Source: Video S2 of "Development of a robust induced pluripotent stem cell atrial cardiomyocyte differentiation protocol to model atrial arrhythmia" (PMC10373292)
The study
The authors differentiate human induced pluripotent stem cells into atrial-like heart muscle cells, compare ways of adding retinoic acid and growth factors, and test the electrical behaviour of the beating sheets.

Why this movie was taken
It belongs to the tests of how atrial monolayers respond to fast (burst) pacing. Monolayers in 6-well plates, made with the day 1 retinoic acid protocol as far as the text indicates, were paced at 10 Hz for 30 s. The movie is a single greyscale panel of fluorescence; brighter should mean higher calcium. The dye given for calcium recordings is Cal-520 AM. The caption calls the recording normalised, meaning processed to amplify the optical signal. The cell line is not stated, nor whether pacing is still on during filming. The methods give 5 ms per frame for optical recordings, but it is not stated that this applies to this movie or its playback. No clock or scale bar is visible in the frames supplied.

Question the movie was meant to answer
What spatial and temporal pattern of calcium activity, if any, is seen across the monolayer after burst pacing?

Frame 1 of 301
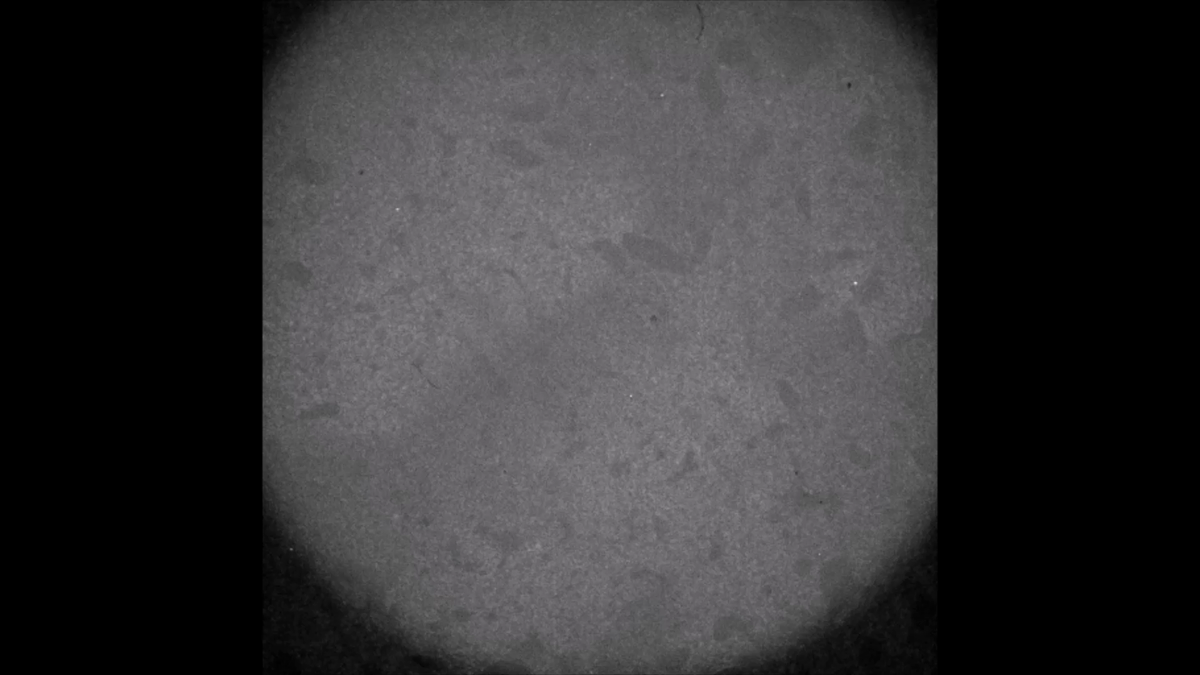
The system is a confluent sheet of human iPSC-derived atrial-like cardiomyocytes filling one well, each cell loaded with a calcium dye, probably Cal-520, that brightens as cytosolic calcium rises. In cardiomyocytes generally, an action potential opens L-type calcium channels, the entering calcium triggers ryanodine receptors to release more from the sarcoplasmic reticulum, and SERCA and the sodium-calcium exchanger then clear it. Gap junctions pass the depolarisation to neighbours, so calcium transients sweep the sheet as a wave, trailed by refractory tissue. Atrial-like cells usually have short action potentials and refractory periods, which leave room for re-entry; 10 Hz bursts test whether fast pacing can break a wave into a self-sustaining circuit.

Here the sheet carries dye almost everywhere, with small dim patches that are probably thin spots, gaps or poorly loaded or non-myocyte cells. Such patches could act as local obstacles to conduction. Calcium signal is modestly higher in broad regions on the left and in the lower central sheet, separated by a dimmer oblique band. That may mean regions at different phases of the calcium cycle, but uneven loading or illumination would look similar. A single frame cannot establish a wave, its direction or re-entry.

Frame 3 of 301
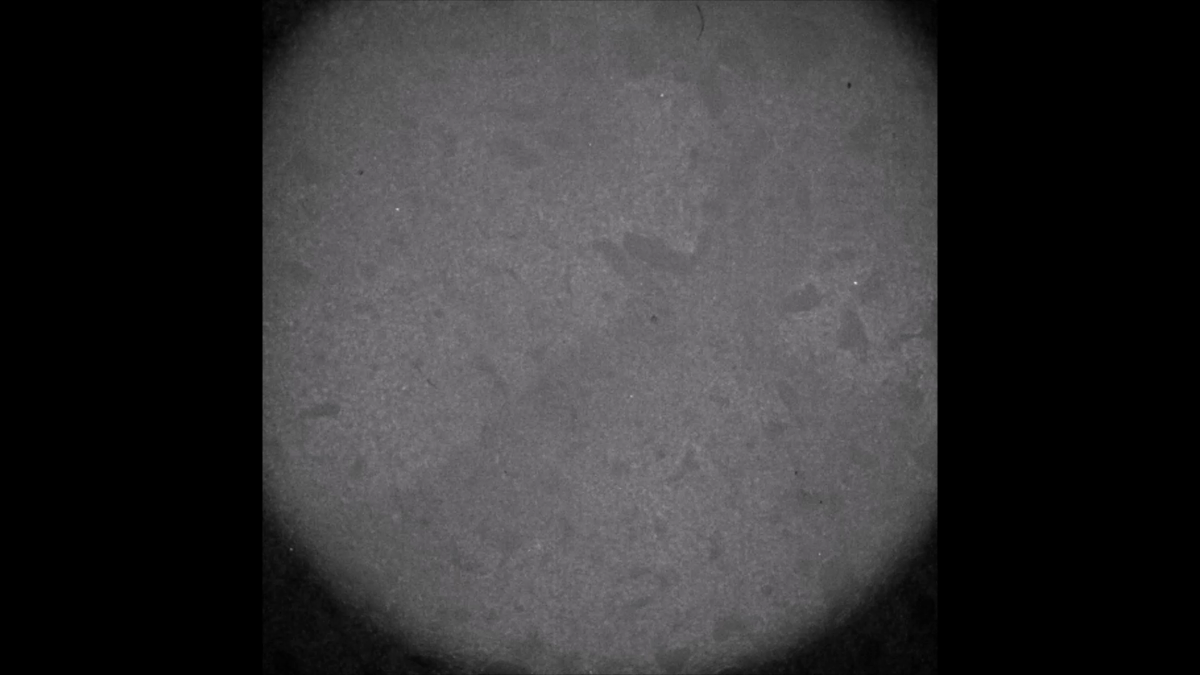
Calcium release is spreading through the sheet as a travelling wave. The raised-calcium region on the left has advanced step by step over both intervals, toward the lower edge and into the dimmer oblique band. Its inner end has turned the other way, climbing from just above the elongated dim patch into the upper centre. Another active area near the right edge is widening. Cells at these edges are probably being depolarised through gap junctions and then releasing stored calcium. The band ahead probably holds cells whose calcium has fallen since an earlier activation. This makes uneven loading or illumination an unlikely explanation for the moving boundaries, though it may still add fixed shading.

Several islands near the right edge and centre stay dim while their neighbours brighten, so they probably contain few responsive myocytes. They may impede or bend conduction. One wave whose ends move in opposite directions suggests turning around a point between them, but separate waves could give the same picture. No circuit has yet closed, so re-entry remains unproven.

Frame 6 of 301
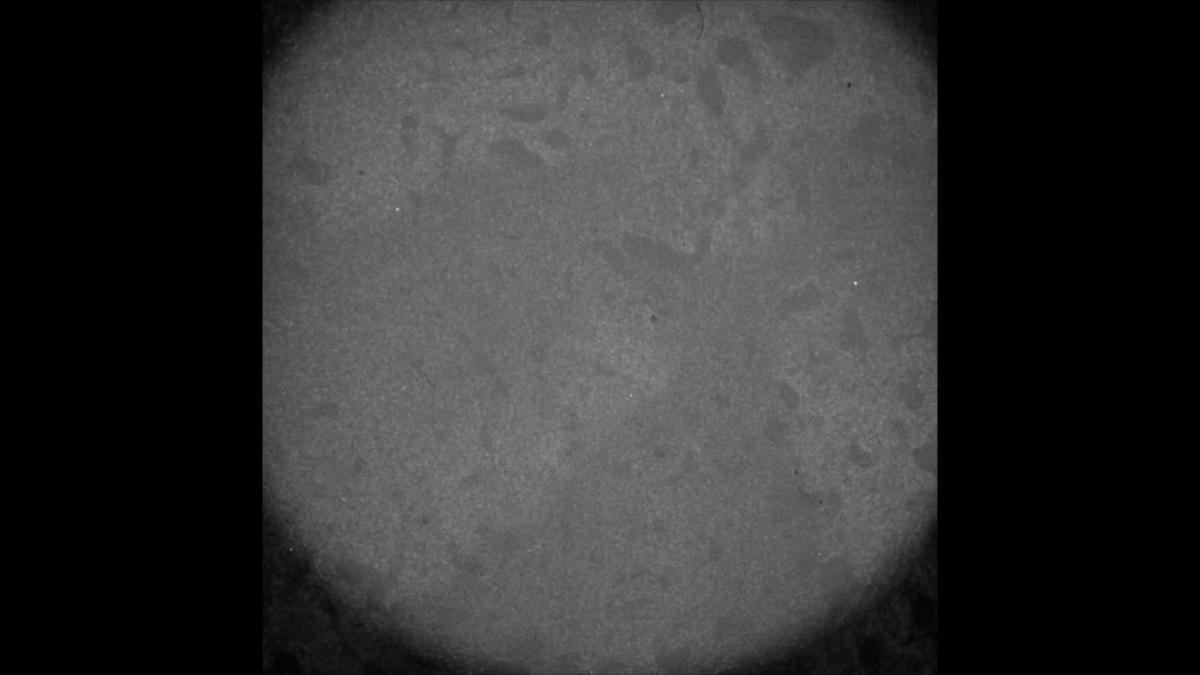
Calcium release is entering the sheet along the top while the earlier oblique wave runs on toward the lower edge, and the cells behind both are already recovering. The limb climbing through the upper centre reaches the top just as activity appears along most of the upper margin. That band lights up too broadly and too nearly together to have spread from this limb alone, so part of it probably comes from beyond the view. It then moves down into the upper left and upper right, and past the right end of the elongated patch. The left-centre cells, active earlier, dim as SERCA and sodium-calcium exchange probably lower their calcium. The joined limbs could belong to a turning wave, but no closed circuit is visible.

The lower-central cells also dim, so their earlier signal probably belonged to a preceding activation. The right-edge activity moves downward as its upper part fades, showing that region follows its own timing.

Islands across the top stand out because their neighbours brighten and they do not, which supports the idea of poorly responsive tissue. The wave passes between them, so they have not blocked conduction here.

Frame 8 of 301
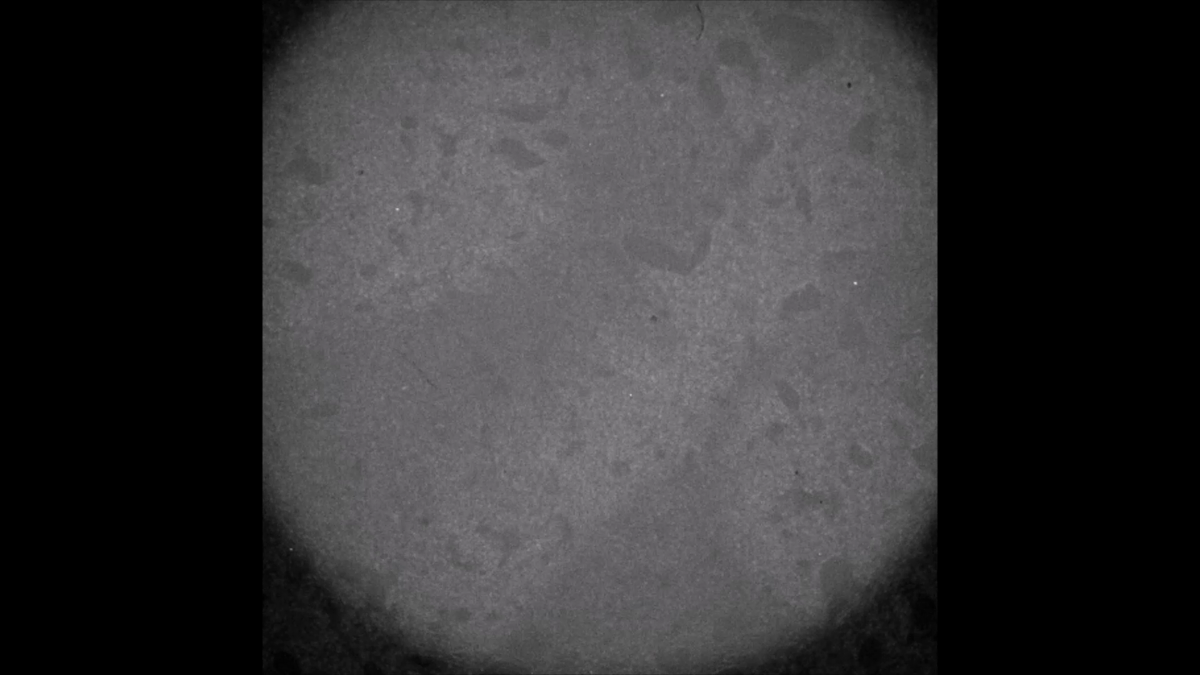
The sheet is now conducting along several fronts in different directions, and part of the activity is heading back into tissue that has just recovered. Calcium release in the upper left advances down into the left-centre, making poorly responsive islands there stand out, while cells along the top fade. Left-centre myocytes have probably regained enough excitability to be activated again. The descent fits a turning wave, or repeated input from beyond the top margin.

The central limb, having passed the right end of the elongated patch, has joined the older left-hand wave into one oblique front that moves toward the lower right. Activity also spreads into the upper right. Meanwhile the right-edge activity pushes inward, narrowing the dim strip between it and the central front. If they meet, they should cancel, because each leaves refractory cells behind it; no collision has happened yet. No complete circuit is visible either.

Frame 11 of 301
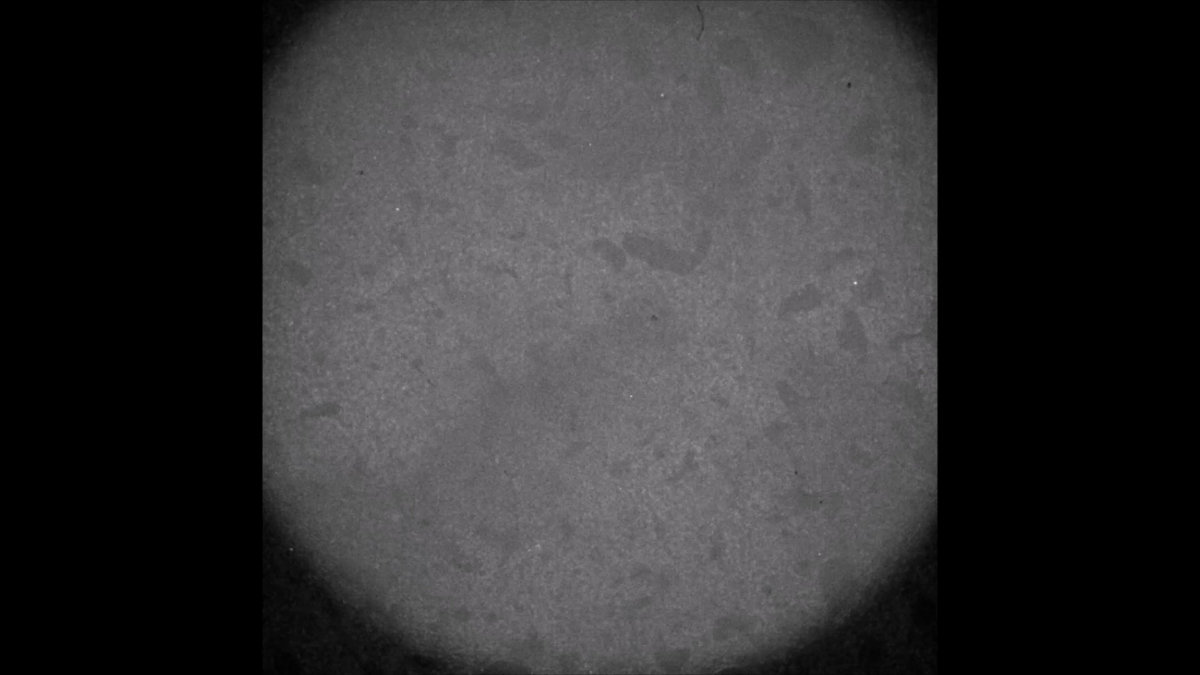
The left-centre myocytes are being activated again, and the pattern resembles the opening one: frame 10 matches frame 1 almost completely. One cycle therefore takes about nine frames, which favours re-entry, although a repeating focus or paced rhythm could do the same. At 5 ms per frame this would be about 22 Hz, implausibly fast for these cells, so the movie's frame interval is probably longer.

The upper-left wave has swept toward the lower left. Its inner limb has reached the elongated central patch and is already turning up above it, as the previous wave did, so this wave end nearly circles a point in the upper left-centre. Behind it, cells along the top recover, so islands there blend in again. The central and right-edge fronts have merged: the dim wedge between them shrank to a remnant near the lower edge, then filled. They probably cancel there, but their aftermath is not yet visible. Meanwhile, the upper-right activity moves down toward right-edge tissue that is dimming as its calcium falls.

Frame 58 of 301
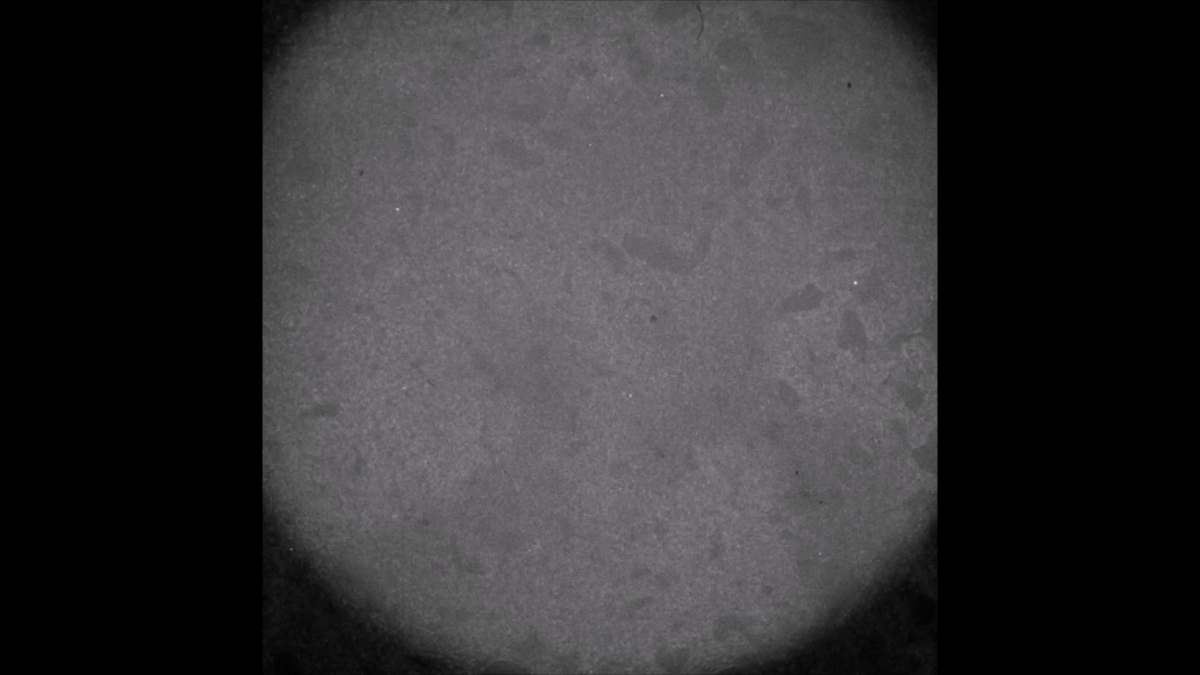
The sheet is sustaining a repeating, multi-front rhythm, but no longer at one rate. Cells on the left and right still fire every nine frames, whereas cells just below the elongated patch have taken ten or eleven since about frame 20, and lower-right cells waited about twelve before firing again near frame 57. The interior therefore no longer answers every wave, probably because its cells have not all recovered when the next one arrives.

In this loop activity appears along the top and descends through left-centre to lower left. The preceding left-hand wave bulges inward to meet a front coming from the right edge, and the two join across the middle before running on toward the lower right. Opposing segments probably cancel where they meet, but their free ends continue.

The free ends are the turning points. One lies left of the lower centre and two lie to the right, turning in both senses, and they have drifted downward since frame 11. Their persistence over several cycles favours linked re-entry, though a fast driver beyond the top margin is also likely. The right edge is now active where it was fading in frame 11, which the nine-frame cycle explains as a difference of phase.

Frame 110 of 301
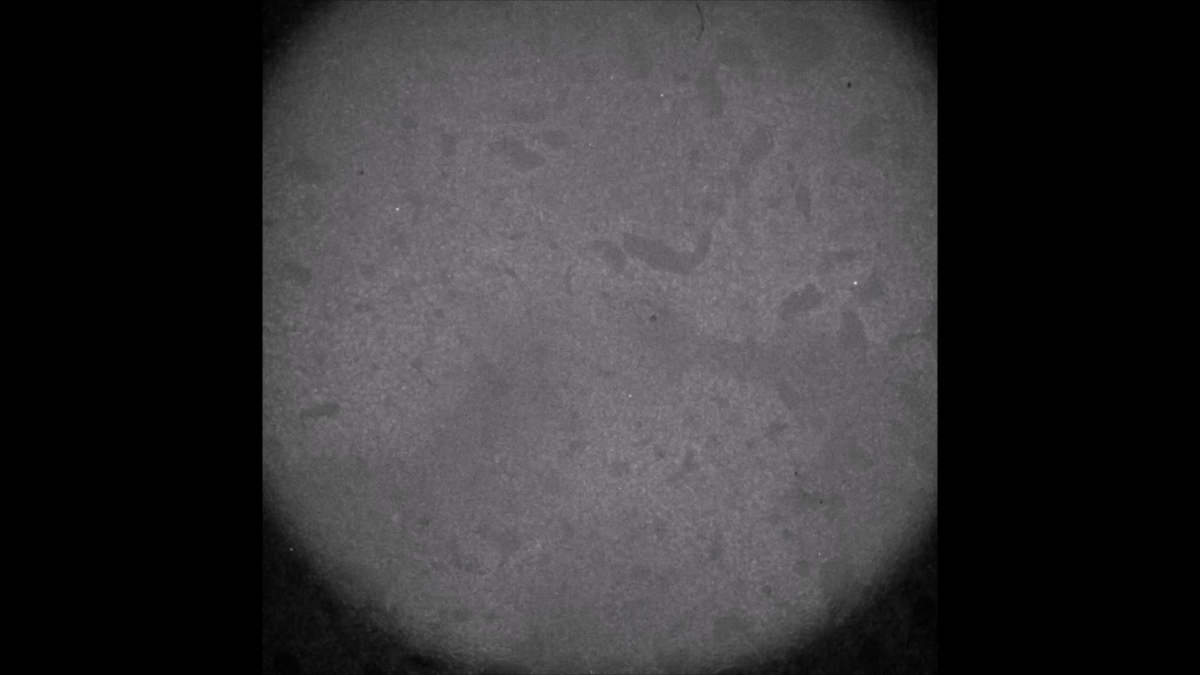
The sheet is still sustaining the rhythm, and one circuit can now be followed nearly all the way round, strengthening the case for re-entry. From the centre, calcium release runs down into the lower-central cells, which are also entered from the lower margin by the tail of an older left-hand wave. It then reaches the lower right and rises toward right-centre tissue. There it hooks inward as a rounded tip, joins the front arriving from the left, and activates the centre again. The right-edge front is thus partly the combined front returning, though activity descending from the upper right also feeds it.

The left-hand cells still fire every nine frames with no obvious loss of calcium signal, while the centre and lower sheet take ten or eleven. Some waves from above must therefore fail. Around frames 71-79 the descending front breaks at the elongated, poorly responsive patch, leaving two free ends that turn in opposite senses and then drift away. The patch is thus probably a site of conduction block and wavebreak. A long-lived turning point sits below it, but it is now closing on one of the newer, oppositely turning ends, so its place is not fixed.

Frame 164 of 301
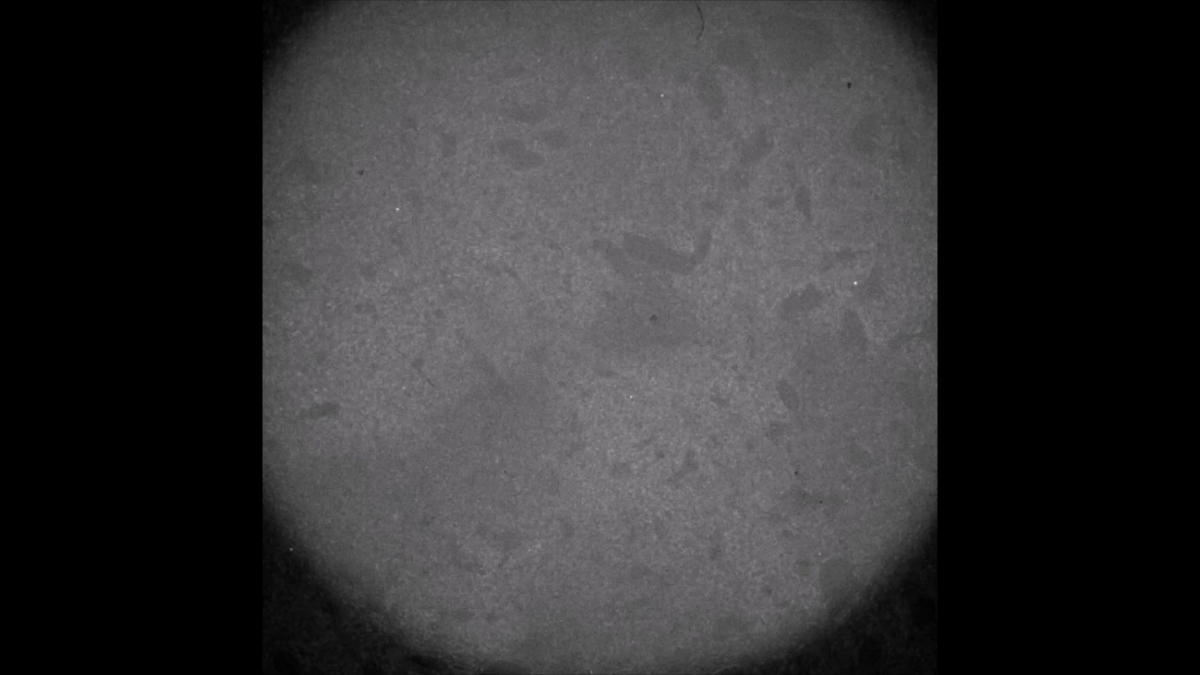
The sheet is still sustaining the rhythm, but its circuits have been rearranged. The turning point below the elongated patch met an oppositely turning end just after frame 110, and both vanished. Near frame 124 another descending front broke at the patch, giving a new opposed pair whose ends moved down and apart. The left-hand cells fire every nine frames throughout, while the centre takes about eleven, so roughly one wave in five from above fails to get through.

In this cycle one front descends through the left to the lower-left cells, another runs down the right edge, and further activity enters at the lower edge. All three join across the lower sheet and rise through the lower-central cells toward a front descending from the top. Only a dim pocket below the elongated patch remains between them, so it is probably a late-activated meeting zone. The lower-central cells are now excited from below.

The two side limbs curl inward around turning points of opposite sense, the arrangement of figure-of-eight re-entry. However, waves still enter first along the top margin, so the fast driver, whether a circuit, a focus or a stimulus, probably lies outside the view.

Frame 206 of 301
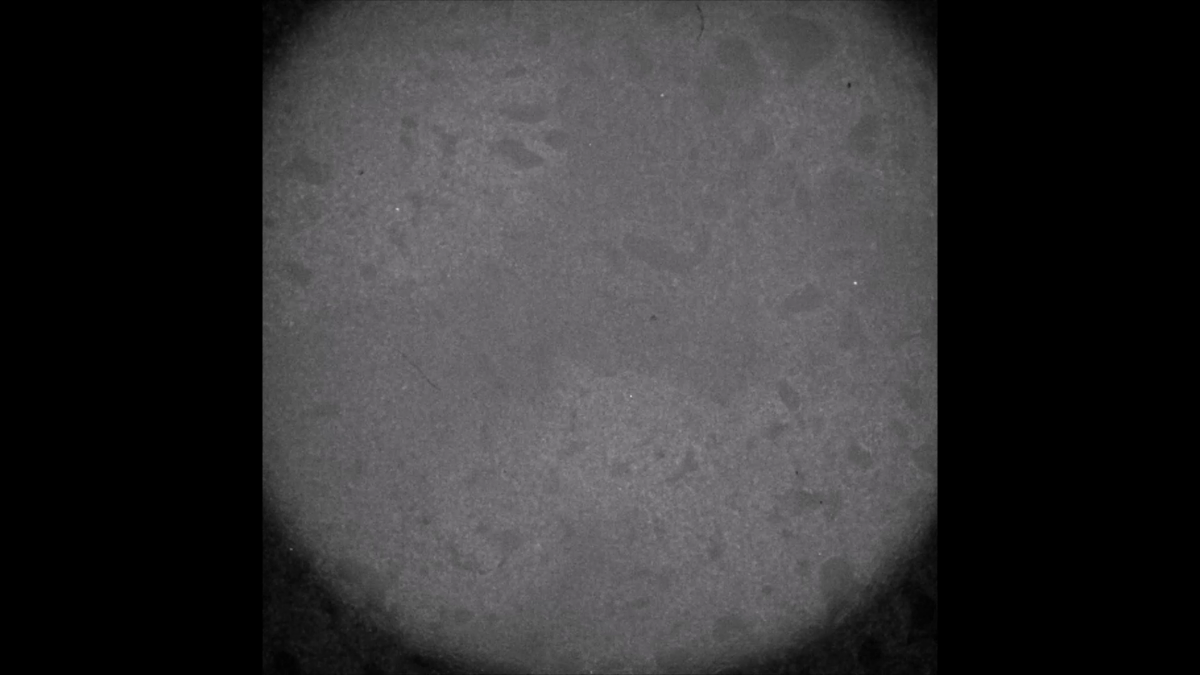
The sheet is still sustaining its rhythm, with the left-hand cells on their 23rd pass of nine frames and the lower centre on about its 20th, and no obvious loss of calcium signal on the left. Release and reuptake there are probably keeping pace with the fast waves, which the interior does not follow one for one.

Conduction is less orderly higher up. After another break at the elongated patch near frame 169, the front entering from the top splits near frame 195 among the poorly responsive islands of the upper centre. The cells between its two ends give small, irregular transients, and the left-hand wave turns up into the gap. At this moment the upper left has fired again while the upper centre has not. The upper-left activity keeps its timing despite this, so it probably does not depend on the broken segment, and its source remains out of view.

Below, the lower-left cells keep an active pocket, the tail of the preceding left-hand wave, that slides along the lower margin to the lower centre, then climbs inward and joins the limbs descending on both sides. Cells that have recovered are thus re-excited by a wave that has curved back, which strengthens the case for re-entry. The combined arch is rising toward the still-dim centre.

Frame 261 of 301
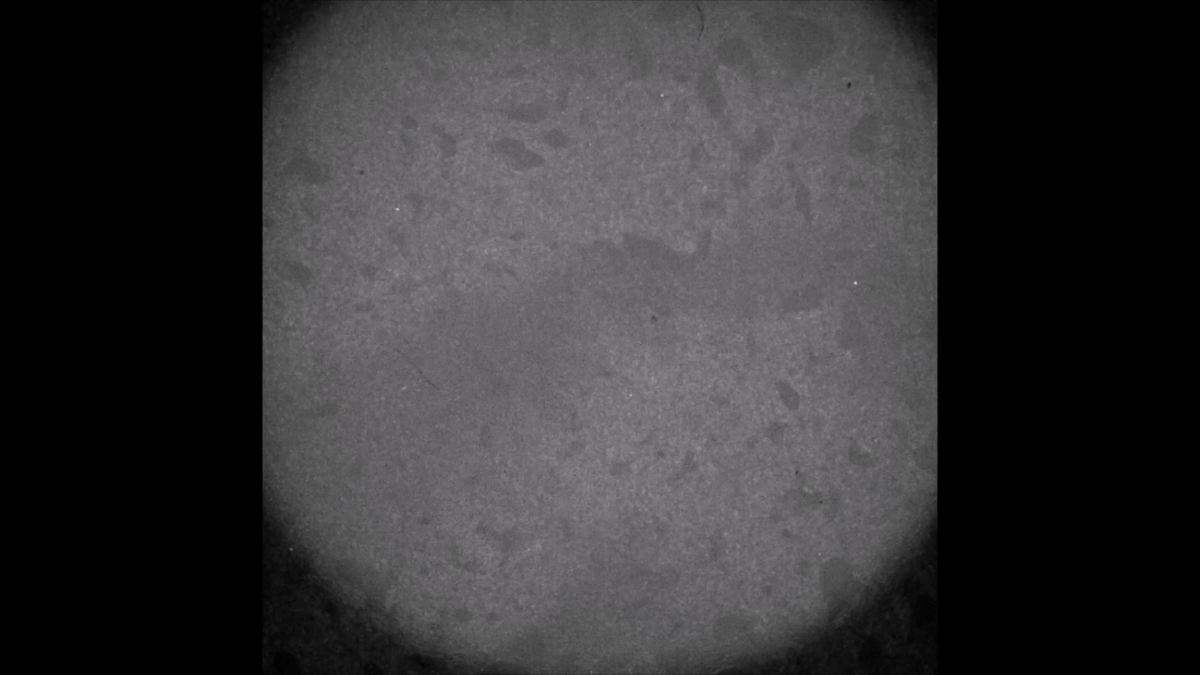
The sheet is still sustaining the organised rhythm, with the left-hand cells on their 29th pass of nine frames and the lower centre on about its 25th. Because the two regions run at different rates, the whole pattern only loosely repeats from one pass to the next, although the left and upper fronts return on time. Calcium signal on the left shows no obvious loss, so cells there are probably recovering fully enough for each wave.

The turning points keep moving. The right-hand one has drifted outward to the right edge, and near frame 255 cells there give only a small transient and then wait for the next wave, as expected close to a turning point.

In this cycle the left-hand wave swings inward to the centre while its older tail slides along the lower margin, and a third limb runs down the right edge. They join across the lower sheet, and a dim wedge right of centre fills last. The central cells are thus reached by the left-hand front as well as from below. The merged front now rises toward the one descending past the elongated patch, where the two probably cancel while their free sides continue.

Linked re-entry remains the best reading for the interior, but the fast upper activity still enters from an unseen source, which could be a circuit, a focus or pacing.

